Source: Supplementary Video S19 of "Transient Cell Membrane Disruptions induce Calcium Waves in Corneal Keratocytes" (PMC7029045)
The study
The authors use a multiphoton laser to make a small, transient tear in the plasma membrane of a single corneal stromal cell, record calcium in that cell and its neighbours, and test candidate calcium sources and signalling routes with drugs, in human and mouse cells and in human corneal tissue.

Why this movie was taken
It is the gap junction inhibitor condition of a drug series that also has an untreated DMEM control. Primary human corneal stromal cells in culture were treated with 18α-glycyrrhetinic acid (18α-GA, 30 µM, 1 h) in DMEM. Green is the calcium indicator dye Cal-520-AM, brighter when calcium inside the cell rises. The circle marks the laser target on the source cell (a 9 µm region, one 820 nm pulse at full power); the other cells were not targeted. Single panel, 20x objective, 1 scan per second, 50 scans. No clock or scale bar is visible; the frame of the pulse is not stated.

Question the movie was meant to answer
With gap junctions inhibited, does calcium change in the targeted cell and in other cells after the laser pulse, and if so where, when and for how long?

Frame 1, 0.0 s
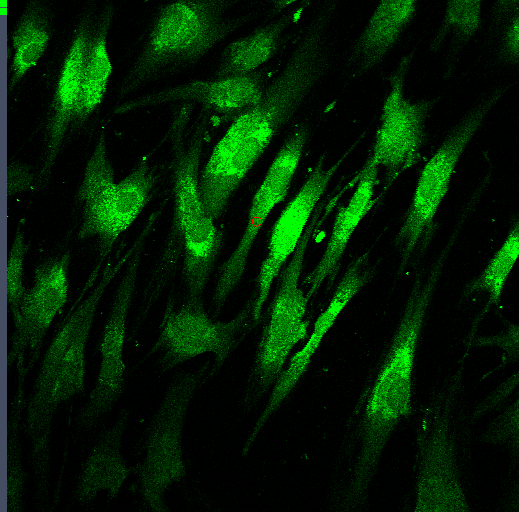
These are stromal cells from the human cornea, spindle-shaped and roughly aligned in culture, as fibroblast-like keratocytes usually are. At rest such cells hold cytosolic calcium near 100 nM, thousands of times below the level outside, by pumping it out across the plasma membrane and into the endoplasmic reticulum. A tear therefore lets calcium rush in down a steep gradient, and stores may add more. Neighbours could learn of the injury in two ways: through connexin channels that pass IP3 or calcium directly between cells, or through a released signal such as ATP acting on surface receptors. 18α-GA is meant to close the first route, so any response that still spreads would favour the second, though the drug can also affect hemichannels and the block is not measured here.

The cells look to be at baseline. The target lies where the source cell's body narrows into a process, and that cell is no brighter than several others; its immediate neighbour is much brighter. Such differences probably reflect dye loading and cell thickness, since Cal-520 is a single-wavelength dye, but one frame cannot exclude raised calcium in the brightest cells. Many cells are separated by dark gaps, though thin processes may touch.

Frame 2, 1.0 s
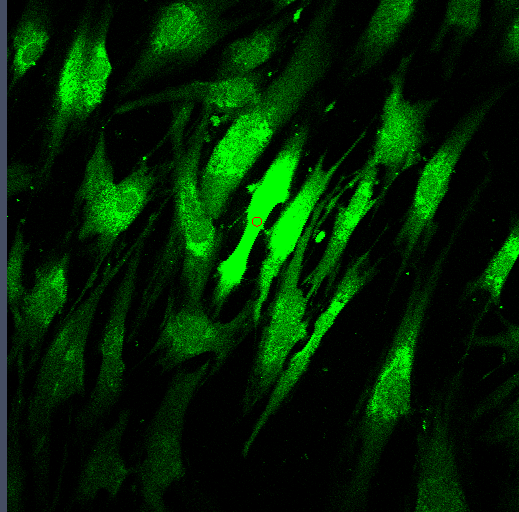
The source cell has been wounded and its cytosolic calcium has surged: Cal-520 now saturates the display through the cell body, nuclear region and most of the process below the target. The pulse therefore fell between these two scans. Calcium probably entered through the tear, but taking the 9 µm circle as a scale, the bright region reaches roughly 70 µm either way. Buffered calcium diffuses only about 10 µm in a second, so store release or entry elsewhere probably helped, or the pulse lengthened the true interval between scans. Saturation hides any gradient.

Neighbours have risen in the same scan. Cal-520 climbs about 60% in the ends of the bright adjacent cell, whose middle now saturates, about 45% in the lower cytoplasm of the broad cell flanking the source, and about 80% in the pale process extending beyond that cell. The rise fades with distance and is absent in some cells 125 µm away, so stray light from the source is an unlikely cause. ATP diffusion would not be expected to act this far this fast. Residual coupling despite 18α-GA, a direct effect of the pulse on neighbours, or a longer interval than labelled could explain it.

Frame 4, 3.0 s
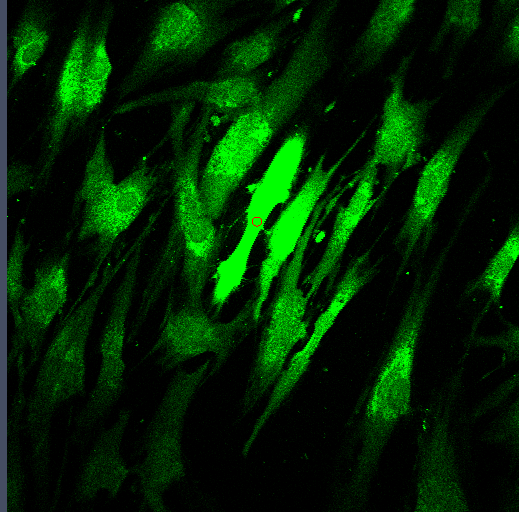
Raised calcium is filling the source cell towards both tips. Over two seconds the bright Cal-520 region advances about 16–19 µm at each end, and the fine side processes near the lower end brighten. The rise had therefore not yet reached the dim tips at the previous scan, rather than their being simply too thin to look bright. The pace, roughly 8–10 µm/s, could reflect diffusion, store release carrying the rise forward, or thin ends crossing the display limit as calcium keeps climbing. The cell shows no sign of recovery, but saturation would hide an early fall, so resealing cannot be judged.

The neighbours that rose with the wound are not falling back. The bright adjacent cell's upper end and the lower cytoplasm of the broad flanking cell each gain a further tenth or so. Their calcium is thus still being supplied, by continuing entry, store release or a signal that persists. The neighbour across the gap on the other side stays at the small step it made at wounding. Receptor signalling through IP3 often takes several seconds, so a slower released signal may still be on its way.

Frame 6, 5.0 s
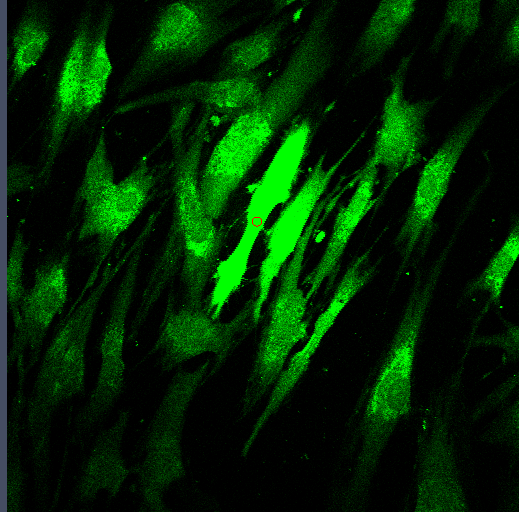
The source cell is still carrying its calcium rise outward into its tapering ends, but more slowly. The bright Cal-520 front advances about 10 µm at the upper end and about 5 µm at the lower end in two seconds, and the finger-like extensions at the lower tip brighten. At roughly 3–6 µm/s this fits calcium spreading by buffered diffusion into narrowing cytoplasm better than a regenerative wave, which would tend to hold its speed. Thinner ends crossing the display limit later could look the same. Calcium at the tips is therefore still climbing at least four seconds after wounding, while saturation hides any decline in the body.

The two neighbours that rose at wounding keep climbing. The bright adjacent cell's lower tail gains about 15% and its upper end about 7%, and the broad cell's lower cytoplasm about 8%. A steady climb over seconds suggests sustained entry, slow store release or leakage through junctions the drug has not closed, rather than a single brief stimulus. The neighbour across the gap and the cell beyond the source's lower tip have changed little since the wound.

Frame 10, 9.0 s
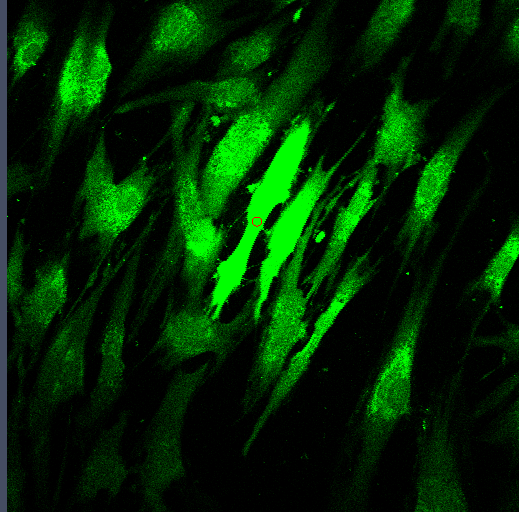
A delayed calcium response has begun in the neighbour across the gap, on the side opposite the bright adjacent cell. Its Cal-520 signal rises from about 6–7 s, first along the edge facing the source cell, then through the previously dimmer nuclear region, while its far edge has hardly changed by 9 s. A response that starts on the wound-facing side suggests the stimulus arrives there, either as ATP or another released signal crossing roughly 25 µm, or through contact with a fine process of the source cell that points toward it. Its calcium then probably spreads by IP3-driven store release or diffusion. The delay of about five to six seconds suits a receptor pathway, but slow leakage through residual junctions despite 18α-GA remains possible.

This response differs from those of the bright adjacent cell and the broad flanking cell, which rose with the wound and are still creeping upward; the adjacent cell's lower tail gains another quarter. More distant cells remain near baseline. In the source cell the advance into the tips has almost stopped, and thin membrane beyond its upper tip becomes visible; the saturated body hides any recovery.

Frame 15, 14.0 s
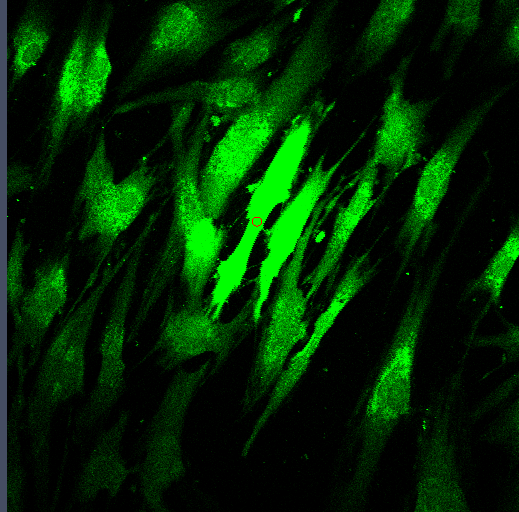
Calcium sweeps through the neighbour across the gap and is then held high. From its wound-facing edge the Cal-520 rise crosses to the far side and down into its lower process at about 10 µm/s; the nuclear region reaches the display limit near 11–12 s, about five seconds after onset, and stays there through 14 s. The cytoplasm below the nucleus brightens by two thirds in this interval, so the rise is not confined to the nucleus. The nuclear signal probably reflects calcium entering through nuclear pores in the thickest part of the cell. A spread over seconds, far slower than the source cell's, suits receptor signalling or slow junctional leakage better than a second tear.

The cell beyond the source cell's lower tip also begins to rise, from about 10 s. The side next to the source's finger-like extensions gains about a fifth by 14 s, its far side much less. A signal delivered at those extensions would explain that pattern, as would relay from the first responder. The bright adjacent cell and the broad flanking cell remain raised and still edge upward. Without a comparison with untreated cells, the extent of spread cannot be credited to 18α-GA.

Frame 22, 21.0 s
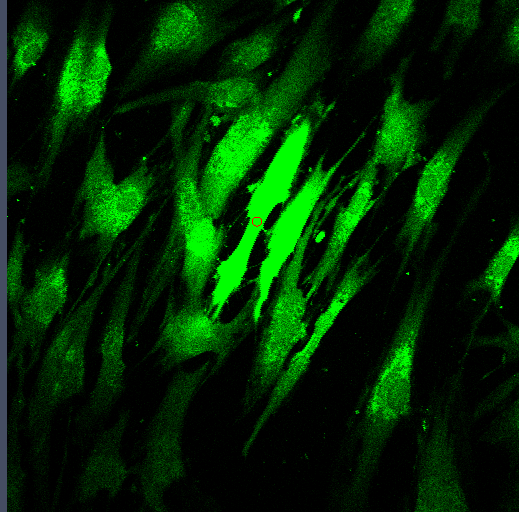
Calcium in the neighbour across the gap is now falling, so its response is a transient lasting roughly 10 s near its peak. Its wound-facing edge, which rose first, has already lost about a quarter of its brightness, while the nuclear region stays near the display limit until about 19 s and turns grainy by 21 s. Endoplasmic reticulum and plasma-membrane pumps are probably removing calcium faster than release supplies it.

The cell beyond the source cell's lower tip accelerates its rise, strongly on the side next to the source's finger-like extensions and only slightly at its far side. It lies about 120 µm from the target but within some 15 µm of those extensions. The later response fits ATP spreading from the wound, but the brightening beside the extensions favours delivery from the source cell's tip, by local release or residual coupling. Relay from the first responder, whose tail comes close, is also possible.

The bright adjacent cell and the broad flanking cell hold their raised calcium. Sustained rises in these two and transients in the others suggest different calcium supplies. The source cell's body remains saturated.

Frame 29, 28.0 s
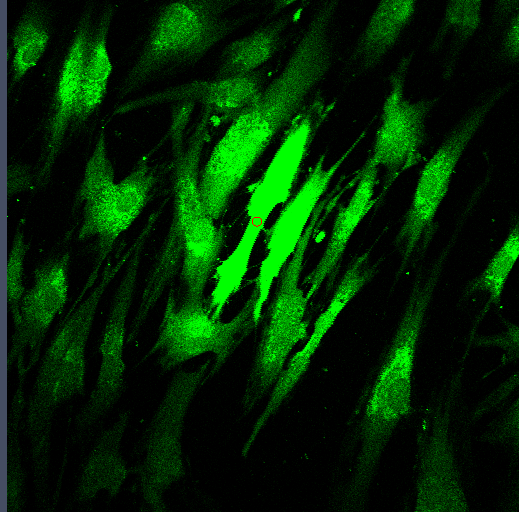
Two untargeted cells are now in opposite phases of their calcium responses. The neighbour across the gap keeps clearing calcium: about half of the rise in its nuclear region is gone by 28 s. Its decline, slower than its five-to-six-second rise, suits pumps working against continuing release or entry.

The cell beyond the source cell's lower tip meanwhile nears its peak. Its centre, beside the source's finger-like extensions, reaches the display limit in places by about 26–28 s, and the rise has now crossed to the cell's far side. The whole climb has taken more than 15 s, perhaps because a weaker or more gradual stimulus makes IP3 more slowly. The halfway points of the two responses are about 10 s apart. ATP diffusing from the wound would take roughly 2 s to 50 µm and 10 s to 120 µm, plus a few seconds of signalling, so that is plausible; relay from the first responder or delivery at the source's tip would also fit.

The source cell's body remains saturated, although its thin tips dim slightly. Its bright neighbour and the broad flanking cell stay raised, and more distant cells show no clear rise.

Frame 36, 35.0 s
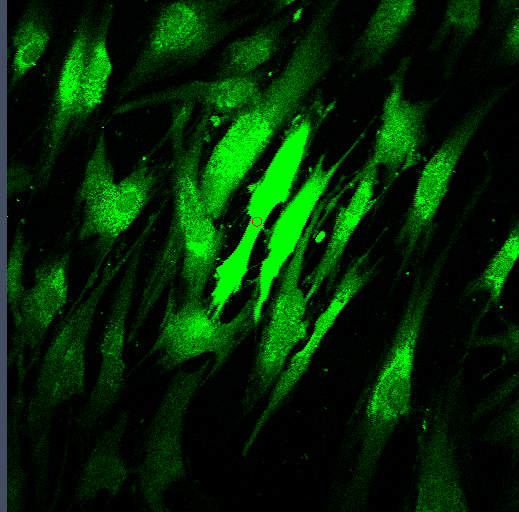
The second responder, beyond the source cell's lower tip, has now passed its peak and begun clearing calcium, so its rise is also turning over. Its central Cal-520 signal peaks at about 30 s, at a little over twice its level just after the wound, then turns grainier and dimmer through 35 s. Whether this peak is weaker than the first responder's cannot be said, because that cell's nuclear signal was cut off at the display limit. The first responder declines more slowly, with about two thirds of its rise now gone, as expected if calcium nears rest and pumps have less to remove.

The source cell's body stays saturated 34 s after wounding, but its thin upper tip has been losing signal since about 14 s, and its lower extensions too. Clearance or a slowing of entry would explain this; the body could be falling unseen. The bright adjacent cell has stopped rising and its lower tail edges down, whereas the broad flanking cell still holds its raised calcium. No further cell clearly joins, so the spread appears to have stalled, perhaps as the signal dilutes and is degraded.

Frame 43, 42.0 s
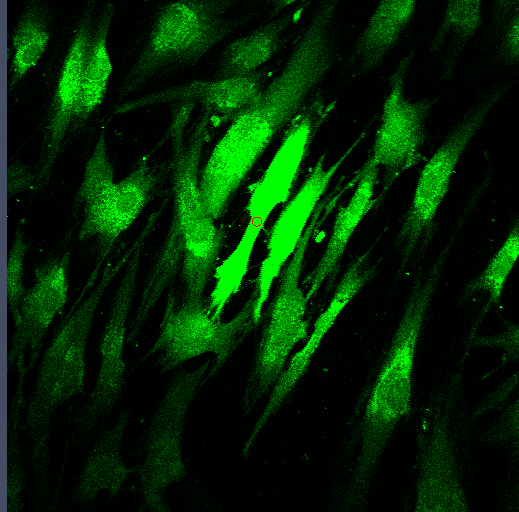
The second responder, beyond the source cell's lower tip, continues to clear calcium but is far from finished. Its central Cal-520 peak falls clearly between 35 and 42 s, yet about half of its rise remains 12 s after the peak. The first responder falls only slightly, with about three quarters of its rise now gone, and its nucleus again looks dimmer than the patch just below it, close to its pattern before the response. That patch was bright before the wound, so dye or organelles concentrated beside the nucleus are its likelier cause.

Pumps in these neighbours evidently still work under 18α-GA, so general failure of calcium clearance is unlikely to explain the source cell, whose body stays saturated 41 s after wounding. Its larger load or continuing entry remains more likely, although its thin upper tip keeps dimming. The bright adjacent cell is now recovering too: its upper end and lower tail both lose signal, while its middle stays saturated. The broad flanking cell does not, and is at its brightest. No new cell responds, consistent with a fading signal.

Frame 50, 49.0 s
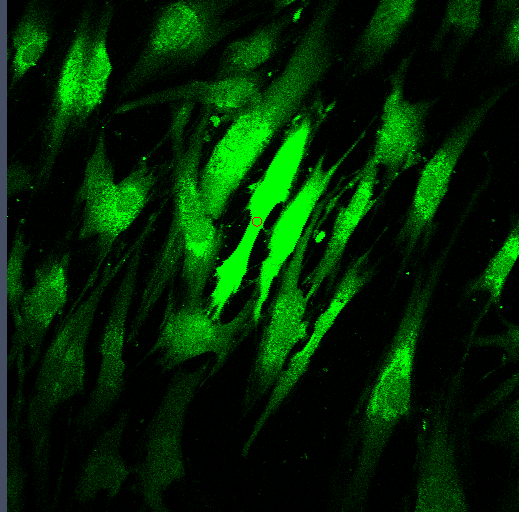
The wounded cell ends the recording still loaded with calcium, though its thin ends show a decline. The source cell's body remains saturated 48 s after wounding, but its upper tip has lost about 30% of its peak rise and its lower extensions are also dimmer. Thin regions drop below the display limit first, so this is probably calcium clearance, although thinning of the ends or dye loss could contribute.

The untargeted cells divide into two patterns. The two delayed responders are returning: the neighbour across the gap has cleared about three quarters of its rise, the cell beyond the lower tip about half. The cells that rose with the wound are slower: the bright adjacent cell has lost only about a fifth to a quarter of its rise at its ends, and the broad flanking cell has hardly fallen at all. Sustained entry, poorer clearance or a continuing link to the source could explain this.

No new cell responds. With 18α-GA present, calcium therefore still rose in at least four untargeted cells, two at once and two after a delay. ATP could account for the delays, but incomplete junction block remains possible, and any reduction in spread needs replicate DMEM controls.

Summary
Corneal stromal cells hold cytosolic calcium low, so a membrane tear lets it flood in, and the injury can then be signalled to neighbours. The source cell was wounded between the first two scans. Its Cal-520 signal saturated through the cell body by 1 s and spread towards both tips, slowing by 5 s. The body stayed saturated to 49 s, but the thin tips dimmed from about 15 s, a first sign of recovery; resealing cannot be judged.

Untargeted cells responded in two ways. The bright adjacent cell and the broad cell flanking the source rose in the same scan as the source, climbed further over the next 10–20 s and stayed high. Two others gave delayed transients, each starting on the side facing the source cell. The neighbour across the gap rose from about 6–7 s, peaked at 11–19 s and had cleared about three quarters of its rise by 42 s. The cell beyond the source's lower tip rose from about 10 s, peaked near 30 s and had cleared about half by 49 s. Beyond about 170 µm, cells showed no clear change.

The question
Yes: calcium rose in the targeted cell and in at least four untargeted cells despite 18α-GA. The source cell responded by 1 s and stayed high for at least 48 s. The adjacent and broad cells rose by 1 s and remained raised at 49 s. The neighbour across the gap is near its peak at 14 s and largely recovered by 35 s; the cell beyond the lower tip is near its peak at 28 s and half recovered at 49 s. The movie answers where and when clearly, but duration only partly, since several responses outlast it. It does not identify the route, and block was not measured. In one DMEM movie of the series, neighbours also rise at once, and the affected area is similar over the first 20 s, then remains larger; one movie of each cannot establish a drug effect. A related isomer, 18β-GA, can also inhibit IP3-mediated calcium release in endothelium (PMC9328419), so 18α-GA might not act on junctions alone.

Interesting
1. Some neighbours rose in the first scan after the pulse, as far as about 165 µm away in a pale process that appears to belong to the broad cell. This is faster than ATP diffusion should allow, and it is absent in a movie of BAPTA-loaded cells, whose source also stays silent. Residual coupling, a direct effect of the pulse or a longer true interval between scans could explain it. Confidence is high that it happened, low on cause. Time-stamped fast imaging and a pulse aimed at cell-free glass would test it.

2. Both delayed responders lit up first on the side facing the source cell, the second beside the source's finger-like extensions. The signal may be delivered there by local release or by contact. Confidence is moderate for the pattern, low for the route. Apyrase combined with 18α-GA, and dye transfer, would separate these.

3. Responses near the wound were sustained and the delayed ones transient. In astrocytes, sustained near responses travel through gap junctions and need external calcium, while far transients follow ATP (PMC5640625). Finding both here under 18α-GA could mean incomplete block or another sustained entry route. Confidence is low. Lower gain, longer recording and removal of external calcium would help.

